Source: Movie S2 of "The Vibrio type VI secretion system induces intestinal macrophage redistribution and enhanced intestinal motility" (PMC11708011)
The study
The authors colonise germ-free zebrafish larvae with a single bacterial strain, either wild-type Vibrio ZWU0020 or a mutant lacking the actin crosslinking domain (ACD) of its type VI secretion system, a syringe-like apparatus. They use live imaging to ask whether the ACD affects gut movement, tissue and immune cells.

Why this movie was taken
It is the wild-type Vibrio example for the gut motility assay; a matching movie shows the ACD mutant. The fish is a live 6-day-old larva, initially germ-free and inoculated at 5 days, imaged 24-30 h after inoculation. Label-free differential interference contrast (grey) shows part of the posterior intestine. Orange arrows on a grid come from image velocimetry: direction and length give the local direction and speed of image motion. Single panel. Recordings were made at 5 frames per second for 5 min; the printed clock here runs from 0 to 299 s over 300 frames. Scale bar 100 µm.

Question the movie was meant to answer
How does the gut tissue move over time in a fish carrying wild-type Vibrio, in what direction, how strongly, and with what rhythm?

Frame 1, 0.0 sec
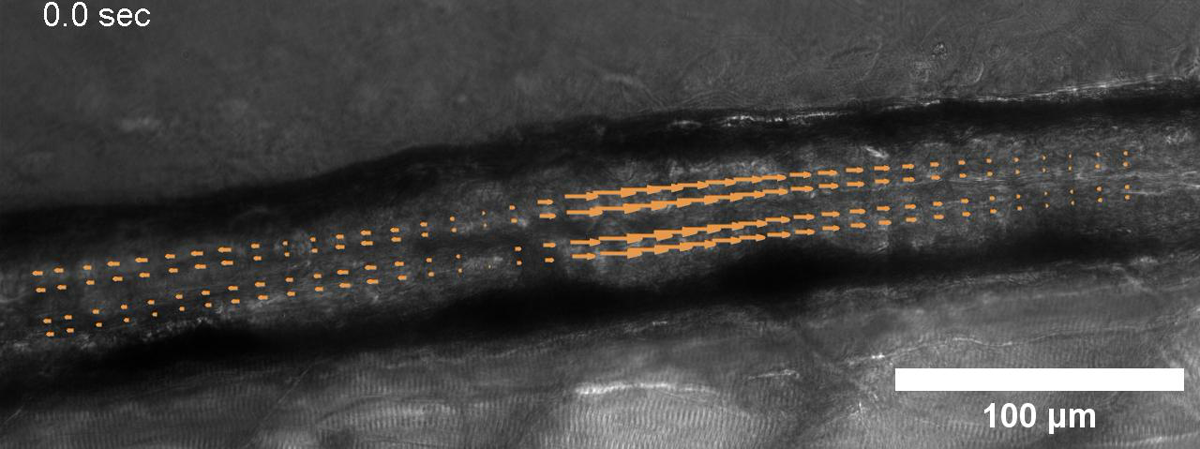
The posterior intestine of this live larva is a muscular tube: a single-layered epithelium surrounds the lumen, wrapped by circular and longitudinal smooth muscle that enteric neurons coordinate. From other work, interstitial cells of Cajal help pace this muscle, and at this age contraction waves pass along the gut even without food. Striated trunk muscle lies alongside and gives a fairly still reference.

Wild-type Vibrio has occupied this initially germ-free gut for about a day, though individual bacteria cannot be made out here. Its type VI apparatus carries an ACD, a domain that crosslinks host actin. In earlier work with *Vibrio cholerae*, the ACD was linked to stronger gut contractions, so the comparison with the mutant asks whether a native strain does the same.

At time zero the gut is already moving. Velocity vectors diverge from a point near mid-segment: tissue on one side slides strongly along the gut axis, fading to almost nothing within roughly 150-200 µm, while tissue on the other side drifts weakly the opposite way. The wall is therefore being stretched lengthwise at the divergence and compressed where the strong motion fades, probably part of a contraction wave. A single frame cannot give the wave's direction or rhythm, and the head-tail orientation is not marked.

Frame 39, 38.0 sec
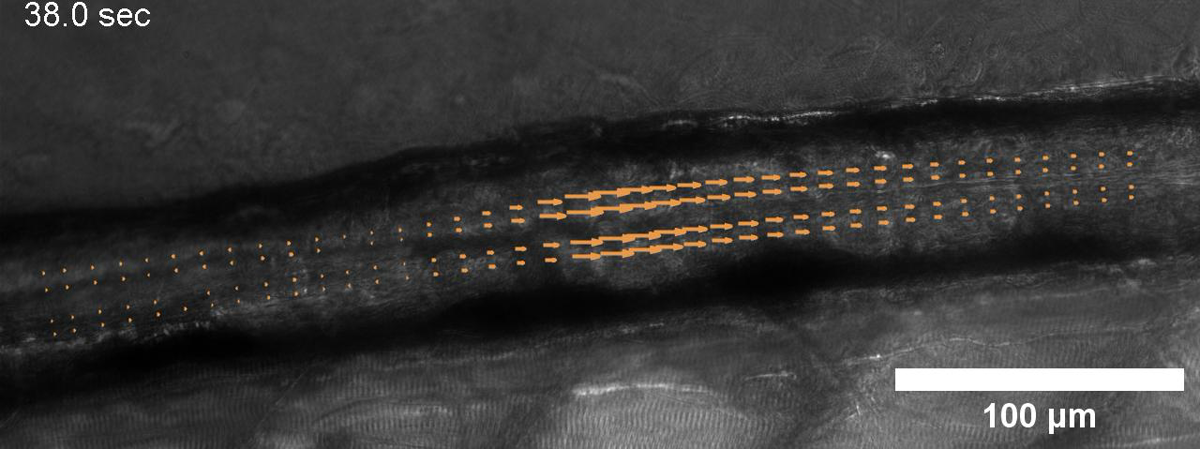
A contraction wave runs along this stretch of gut, and the wall moves back and forth along its axis rather than sliding steadily one way. The divergence advances with the first stroke, from near mid-segment at 0 s almost to the end the stroke points to by 5 s, roughly 40 µm/s. By 6 s most of the segment shifts the opposite way. At 13 s tissue from both sides converges on mid-segment, compressing wall close to where it was stretched earlier. Motion fades to near stillness by about 25 s. At 36 s a forward stroke starts across nearly the whole segment, and by 38 s it is concentrated in the same stretch as at 0 s. The striated trunk muscle stays still, so this movement belongs to the intestine.

Smooth muscle probably contracts, relaxes and recoils, then rests until the next drive from pacemaker cells or enteric neurons. The similar pattern at 0 and 38 s suggests a repeating cycle, and in other work larval gut contractions recur about every half minute, but two strokes cannot fix a period. The opposite drift beyond the stroke is almost absent this time, so successive contractions are not identical.

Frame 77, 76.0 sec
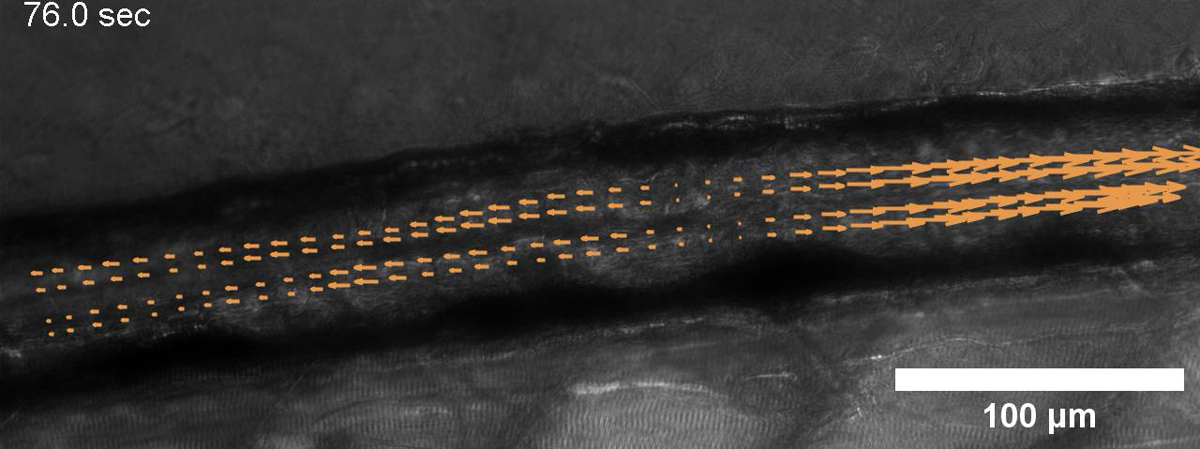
A second and a third contraction wave cross this stretch of gut, travelling the same way as the first. At 38 s the wall is driven forward from mid-segment; by 44 s the divergence lies near the end the stroke points to, and most tissue behind it is sliding back. After a late recoil and a weak forward drift, the gut is nearly still at 63 s. Forward motion builds across the whole segment from 67 s, a divergence appears nearer the trailing end at 70 s, and the stroke almost stops for a moment at 73 s. By 76 s the divergence is past mid-segment, driving the wall ahead harder than in the strokes so far.

The fronts shift about 180-210 µm in 6 s, roughly 30-35 µm/s. Circular muscle squeezing locally could push wall both ways, though longitudinal muscle shortening ahead could also pull it. The divergence crosses mid-segment near 40 and 74 s, supporting a repeating rhythm with a pause. The missing back-drift at 38 s, which I read as variation, may partly reflect wave phase. Whether travel is tailward remains unmarked.

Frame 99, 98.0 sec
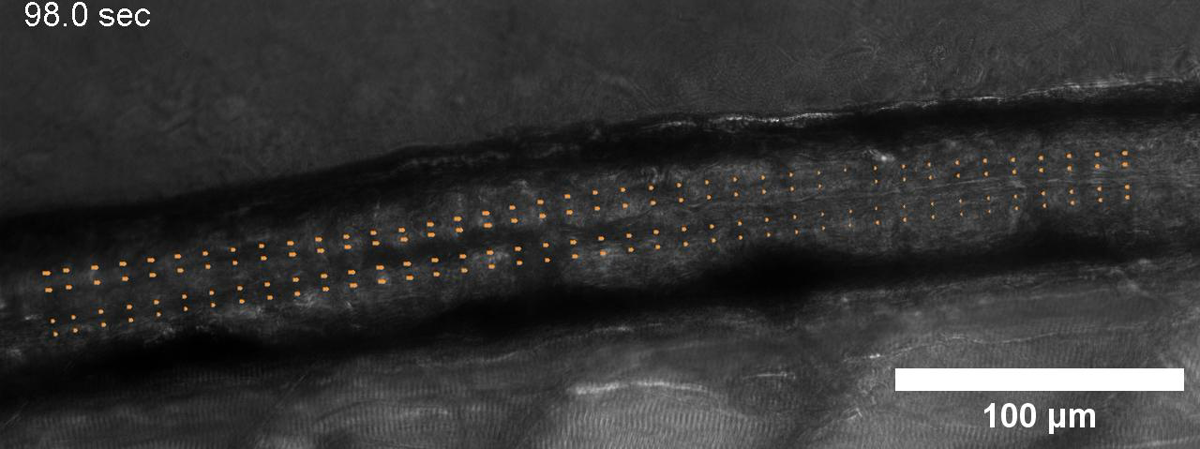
The gut completes a third contraction cycle with rapid reversals, then settles into its pause. The divergence moves on by about 70-80 µm between 76 and 80 s, and by 82-83 s it has left the view, so most moving wall is sliding back. That is about 20 µm/s, slower than the 30-35 µm/s earlier in this wave, perhaps because the growing back-slide masks some of the forward travel.

The back-slide does not simply fade. At 86 s the wall from the trailing side to well past mid-segment surges forward, at 87 s it slides back again, hardest toward the leading end, and at 88 s nearly the whole segment surges forward once more. Relaxing muscle and recoiling tissue should lose speed at each swing, so smooth muscle is probably contracting in short bursts, although pulls from outside the view are possible.

By 90-91 s only the leading end still slides back, and after a faint forward drift at 92-97 s the segment is nearly still at 98 s. Quiet phases near 25, 63 and 98 s fit a rhythm of roughly 34-39 s, probably set by pacemaker cells or enteric neurons.

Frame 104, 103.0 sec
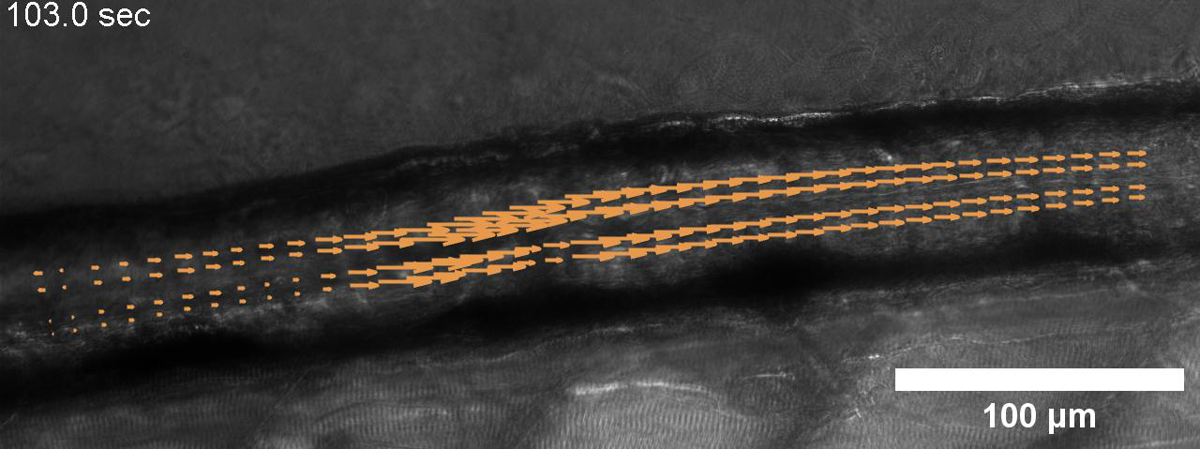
The gut ends its pause with a fourth contraction stroke, again directed forward. Most of the wall is nearly still from 100 to 102 s; by 103 s nearly the whole visible segment, over 350 µm, is sliding forward. Motion is weakest at the trailing end, where a few points drift back, and peaks just behind mid-segment. Wall is therefore stretched up to that peak and compressed ahead of it. Circular muscle probably squeezes near the trailing end, though longitudinal shortening ahead could also pull wall forward.

The stroke begins near where one began at 70 s, about 33 s earlier, so the interval should be widened to roughly 33-39 s. That supports a repeating drive with some variability.

At 99 s the entire segment also moves forward, strongly over the trailing half and less than half as fast at the leading end, while trunk muscle stays put. It is nearly gone at 100 s. The fall-off along the gut suggests a brief push from a contraction beyond the trailing end, transmitted through connected wall, rather than a wave passing through.

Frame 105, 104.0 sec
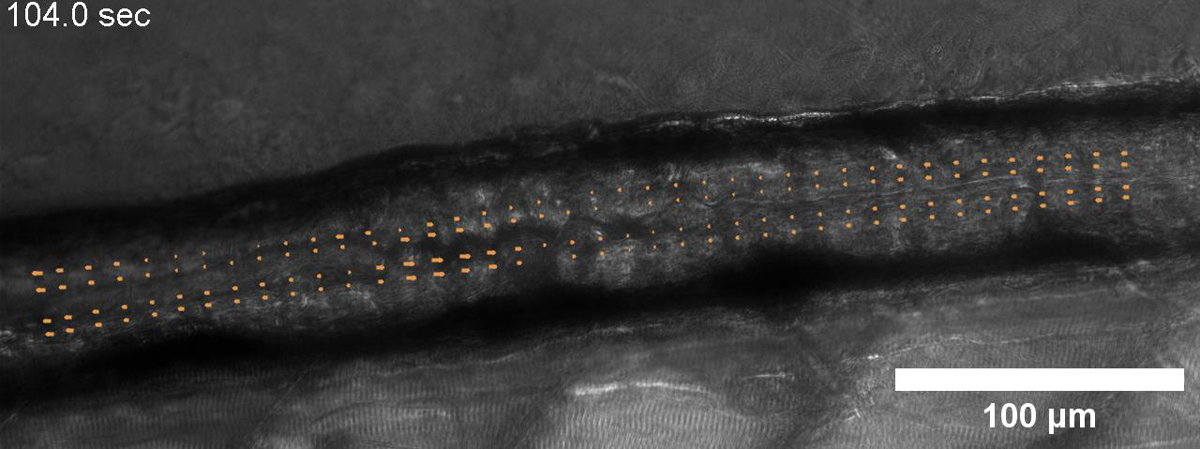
The gut wall almost stops within a second of the forward stroke at 103 s, so the stroke was a brief pulse, not a sustained slide. Only weak residual motion remains. A short stretch just behind mid-segment, where the push had peaked, still creeps forward, while the trailing end and the leading half drift slightly back. Trunk muscle is unmoved, so this braking occurs in the gut itself.

The mixed directions suggest that recoil is just beginning at both ends while the most strongly driven stretch has not yet let go. Smooth muscle there is probably still holding tension against the resistance of stretched tissue behind and compressed wall ahead. Alternatively, the drive has already ended and this tissue is simply the last to slow. Velocity alone cannot separate these.

I called 103 s the fourth stroke of the cycle, but like the tug at 99 s it has proved short, so it may be a preliminary pulse, and the 33 s lower limit on the rhythm is provisional.

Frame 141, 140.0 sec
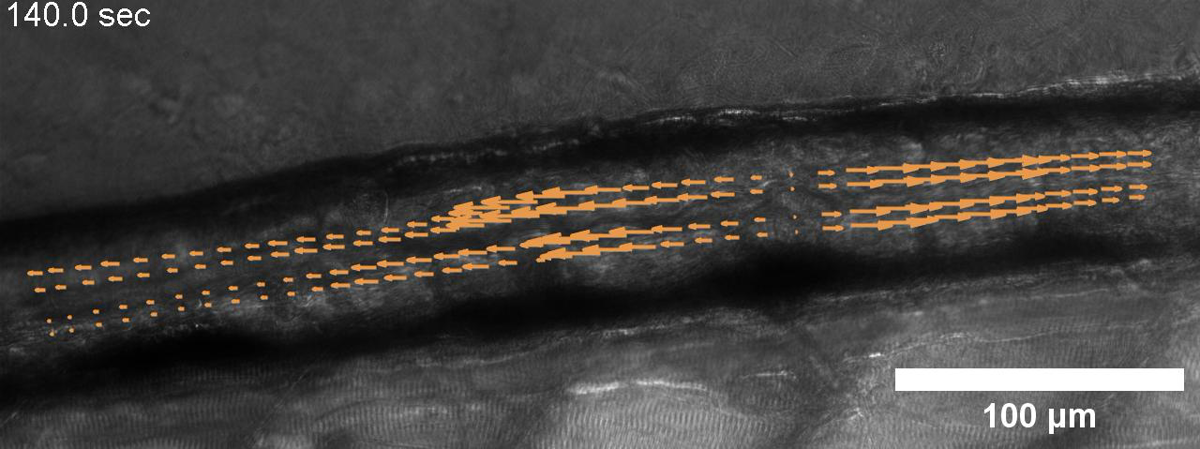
The gut completes another contraction cycle and starts the next a little sooner than before. A second, stronger forward stroke follows at 107 s, and by 110 s wall ahead of mid-segment is driven strongly forward while wall behind drifts weakly back, so the 103 s stroke was probably this wave's onset after all. The divergence crosses mid-segment near 109 s, about 35 s after the last.

By 112-113 s most of the segment slides back, fastest around mid-segment, interrupted by brief forward swings at 114 and 118 s. At 122-123 s nearly the whole wall surges forward, shifting up to about 6 µm in one second, far more than the faint drift at 94 s. With no divergence in view, this could be an elastic rebound or an extra muscle pull. Only weak motion remains at 128-132 s.

A forward drift then grows from the trailing end, and the next divergence crosses mid-segment near 139 s, about 30 s after the last. By 140 s it sits about 90 µm nearer the leading end than at 110 s, having moved at roughly 45 µm/s since 136 s. The pacemaker or neural drive therefore seems somewhat variable. Strong back-slide behind it compresses the trailing wall, so this contraction pushes or pulls tissue both ways.

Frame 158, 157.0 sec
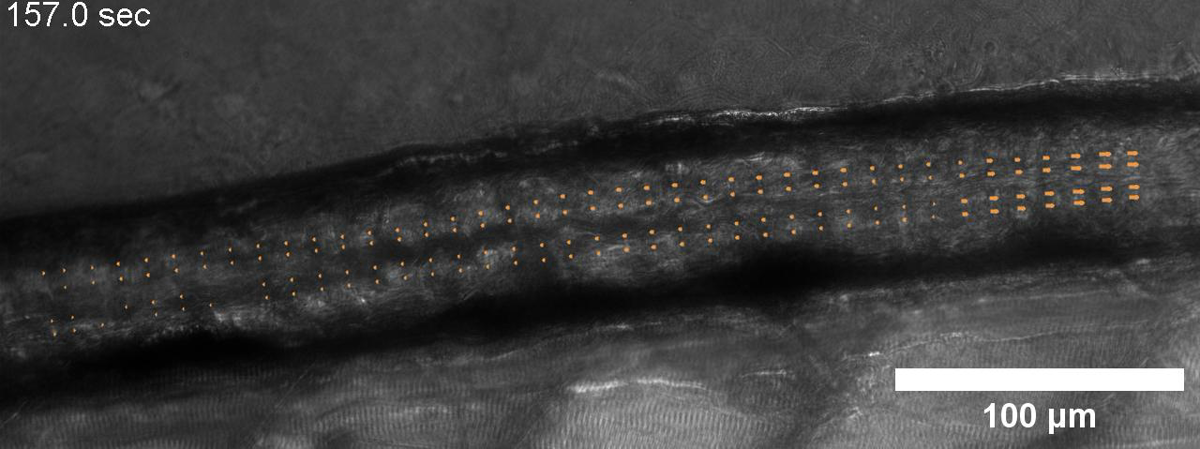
The contraction wave runs toward the leading end of this gut segment, then the wall jerks back and forth before resting. The divergence advances about 75-80 µm by 143 s, roughly 25 µm/s, slower than when it crossed mid-segment. At 146 s wall behind and around mid-segment surges forward while the leading end slides back, compressing tissue between them. The mid-segment wall reverses at 147-148 s, moves forward at 149 s, back at 150 s, and forward again at 151 s, at least as strongly.

These reversals are only about 1-3 s apart, much faster than the main cycle. Soft, viscous tissue should not ring like a spring, and the last surge has not decayed, so smooth muscle is probably contracting repeatedly, perhaps in bursts or just outside the view. That makes the purely elastic rebound I offered for 122 s less likely.

By 154 s only the leading stretch still moves strongly, and by 157 s almost all is quiet. This rest comes about 18 s after the wave crossed mid-segment, close to the 19 s or so of the previous cycle.

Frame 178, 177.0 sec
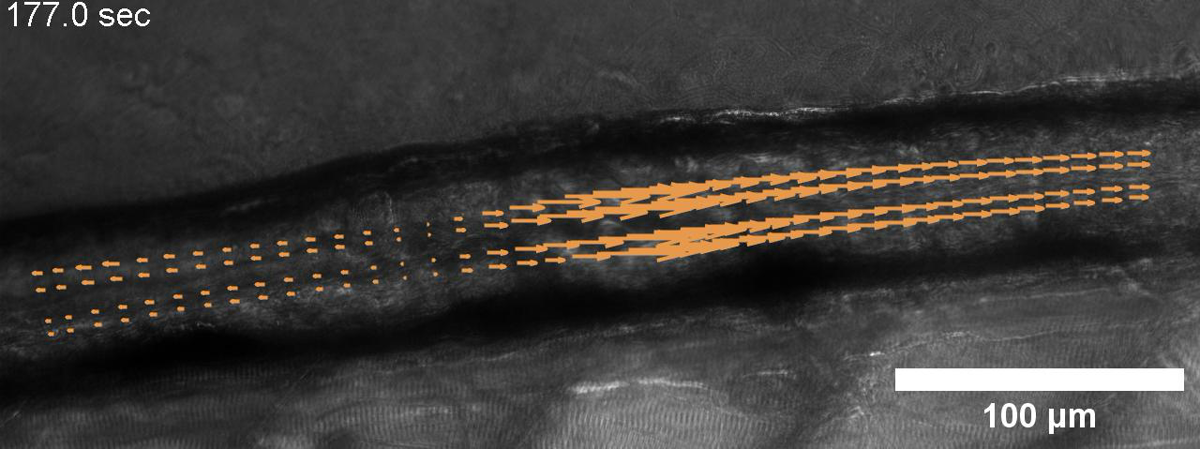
The gut wakes from its rest with another contraction wave, entering from the trailing end and travelling the same way as before. The wall stays nearly still to 166 s, and a weak forward drift involves the whole segment by 170 s. At 173 s the whole segment is jerked strongly forward, by up to about 5 µm in one second, hardest behind mid-segment. It almost stops at 174-175 s, much as after the 103 s stroke, so this was a preliminary pulse, probably from a contraction still near the trailing end.

The stroke resumes at 176 s and by 177 s is the stronger of the two, while the trailing wall slides back. Behind its peak about 60 µm of wall is being stretched; ahead of it, tissue is compressed. The divergence has not yet moved on, so the contraction is strengthening in place at this moment.

It still lies short of mid-segment 38 s after the previous wave crossed near 139 s, against about 30 s for the interval before. The cycle is therefore not steadily shortening; a longer rest has followed the earlier-than-usual wave.

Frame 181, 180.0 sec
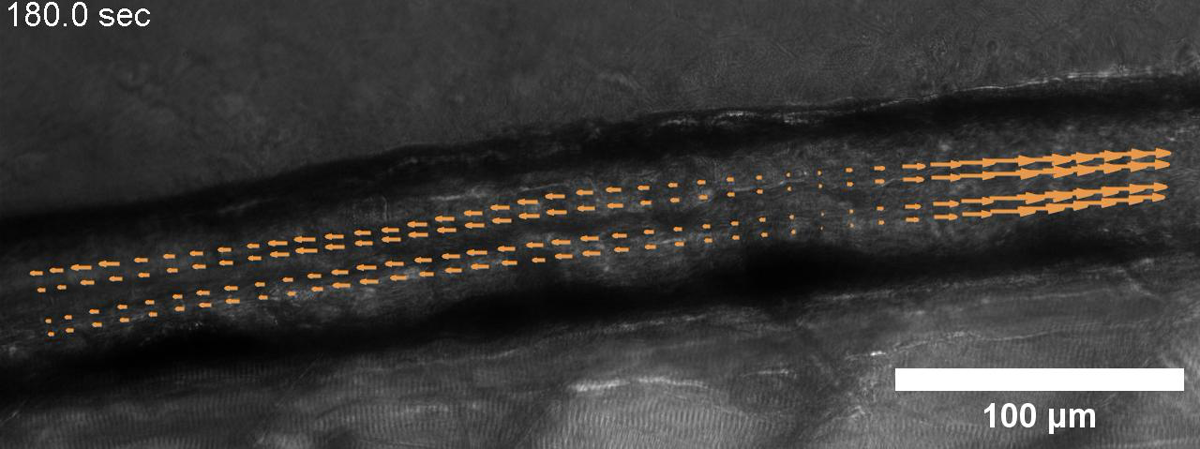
The contraction wave sweeps through mid-segment and reaches the leading part of this gut stretch, dragging the wall behind it into reverse. Wall at and just behind mid-segment was sliding forward fastest at 177 s, when it shifted about 9 µm in one second; it slows by 178 s and slides back by 179 s, while the forward stroke persists only toward the leading end. The back-slide fades toward the trailing end, so that wall is now being compressed while tissue around the divergence is stretched.

The divergence advances about 135 µm in 3 s, unevenly, or roughly 45 µm/s. It crosses mid-segment near 178 s, about 39 s after the previous wave. Part of this speed may reflect growing back-slide shifting the point of zero motion, rather than a faster muscle signal.

The rapid reversal probably reflects relaxing smooth muscle and recoil of displaced wall as contraction moves on, although active pulling from the trailing side is possible.

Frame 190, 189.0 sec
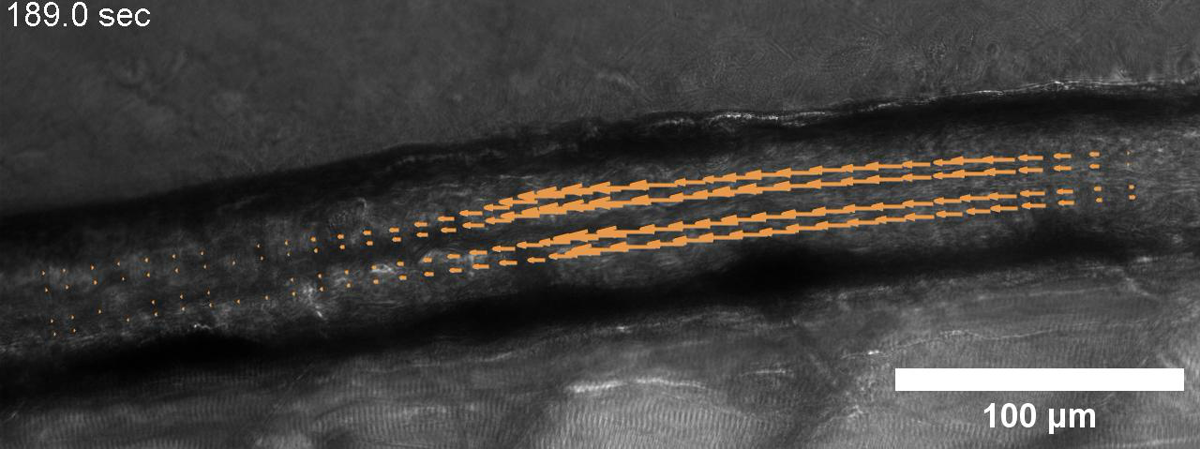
The contraction wave leaves the leading end of this gut stretch, and the wall slides back in at least two fast strokes instead of settling at once. The divergence advances about 85-90 µm from 180 to 182 s, matching the faster speed just seen, and is gone by 184 s, when the whole segment slides back.

By 186 s the back-slide is strongest from mid-segment toward the leading end, while trailing wall is almost still, so tissue behind mid-segment is compressed. At 188 s the trailing half moves forward against leading wall still sliding back, and at 189 s strong back-slide returns around mid-segment while motion at the leading end weakens. The trunk muscle stays put.

The two strokes are about 3 s apart, much like the rapid reversals at 146-151 s. The second is about as fast at its peak but much briefer, carrying mid-segment wall back less than 2 µm in a second against about 4 µm during the first. A fading recoil of relaxing muscle and displaced tissue could explain that, with rebound of the compressed wall at 188 s; a short re-contraction late in the cycle remains possible.

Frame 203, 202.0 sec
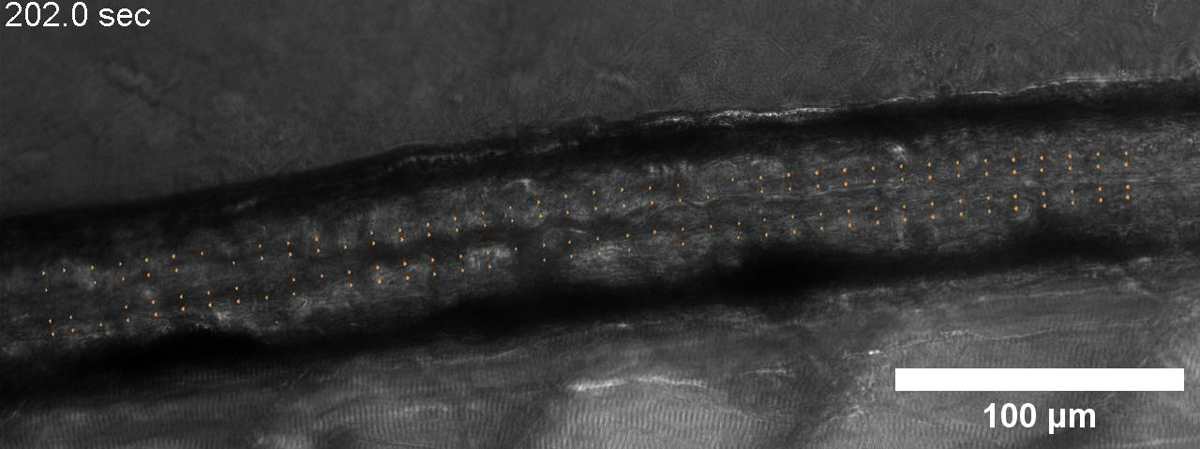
The gut finishes this cycle with one more forward surge, then its muscle goes quiet. The wall behind mid-segment reverses at 190 s, and by 191 s most of it drives forward, while leading wall still slides back, so tissue about 100 µm from the leading end is compressed. That meeting zone hardly moves through 192 s, then vanishes at 193 s as the leading wall turns forward too and motion peaks toward that end. The opposing back-slide has probably given way, so this is not the passage of a front. The surge resembles the one at 151-154 s and shifts wall about 5 µm in a second. That is no weaker than the backward strokes before it, which favours another late burst of contraction, although recoil may add to it.

Forward motion is weak by 196 s; a faint back-drift at 198 s fades to near stillness by 200-202 s. That steady decay fits relaxing muscle and viscous tissue with no new drive.

Rest comes about 22 s after the wave crossed mid-segment, against about 18 s in the previous cycle. The contraction sequence may therefore be fairly stereotyped, with variable rest explaining some of the irregular rhythm.

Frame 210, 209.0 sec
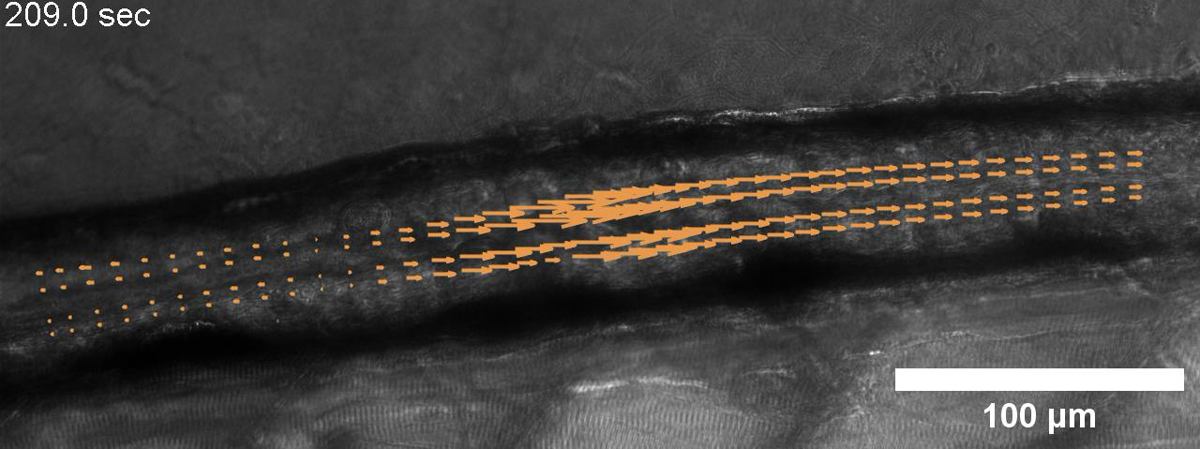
The gut cuts its rest short and launches another contraction wave, again entering from the trailing end and travelling in the forward direction. A weak forward tug at 203 s, strongest in the trailing half, ebbs slowly over the next two seconds. By 206 s the whole segment drifts gently forward, much as at 167-170 s. These drifts probably reflect contraction just outside the view pulling or pushing connected wall before the wave arrives.

Motion builds steeply from 207 to 209 s, with its peak moving toward mid-segment. Wall behind the peak is stretched, tissue ahead is compressed, and the trailing end starts drifting back.

The divergence, still about 95 µm short of mid-segment, should cross within about 2-3 s, some 33-34 s after the last passage. This stroke follows quiet by only 7-9 s, against about 16 s of rest before the 173 s pulse. That difference accounts for most of the shorter interval, supporting variable rest over a fairly fixed contraction sequence.

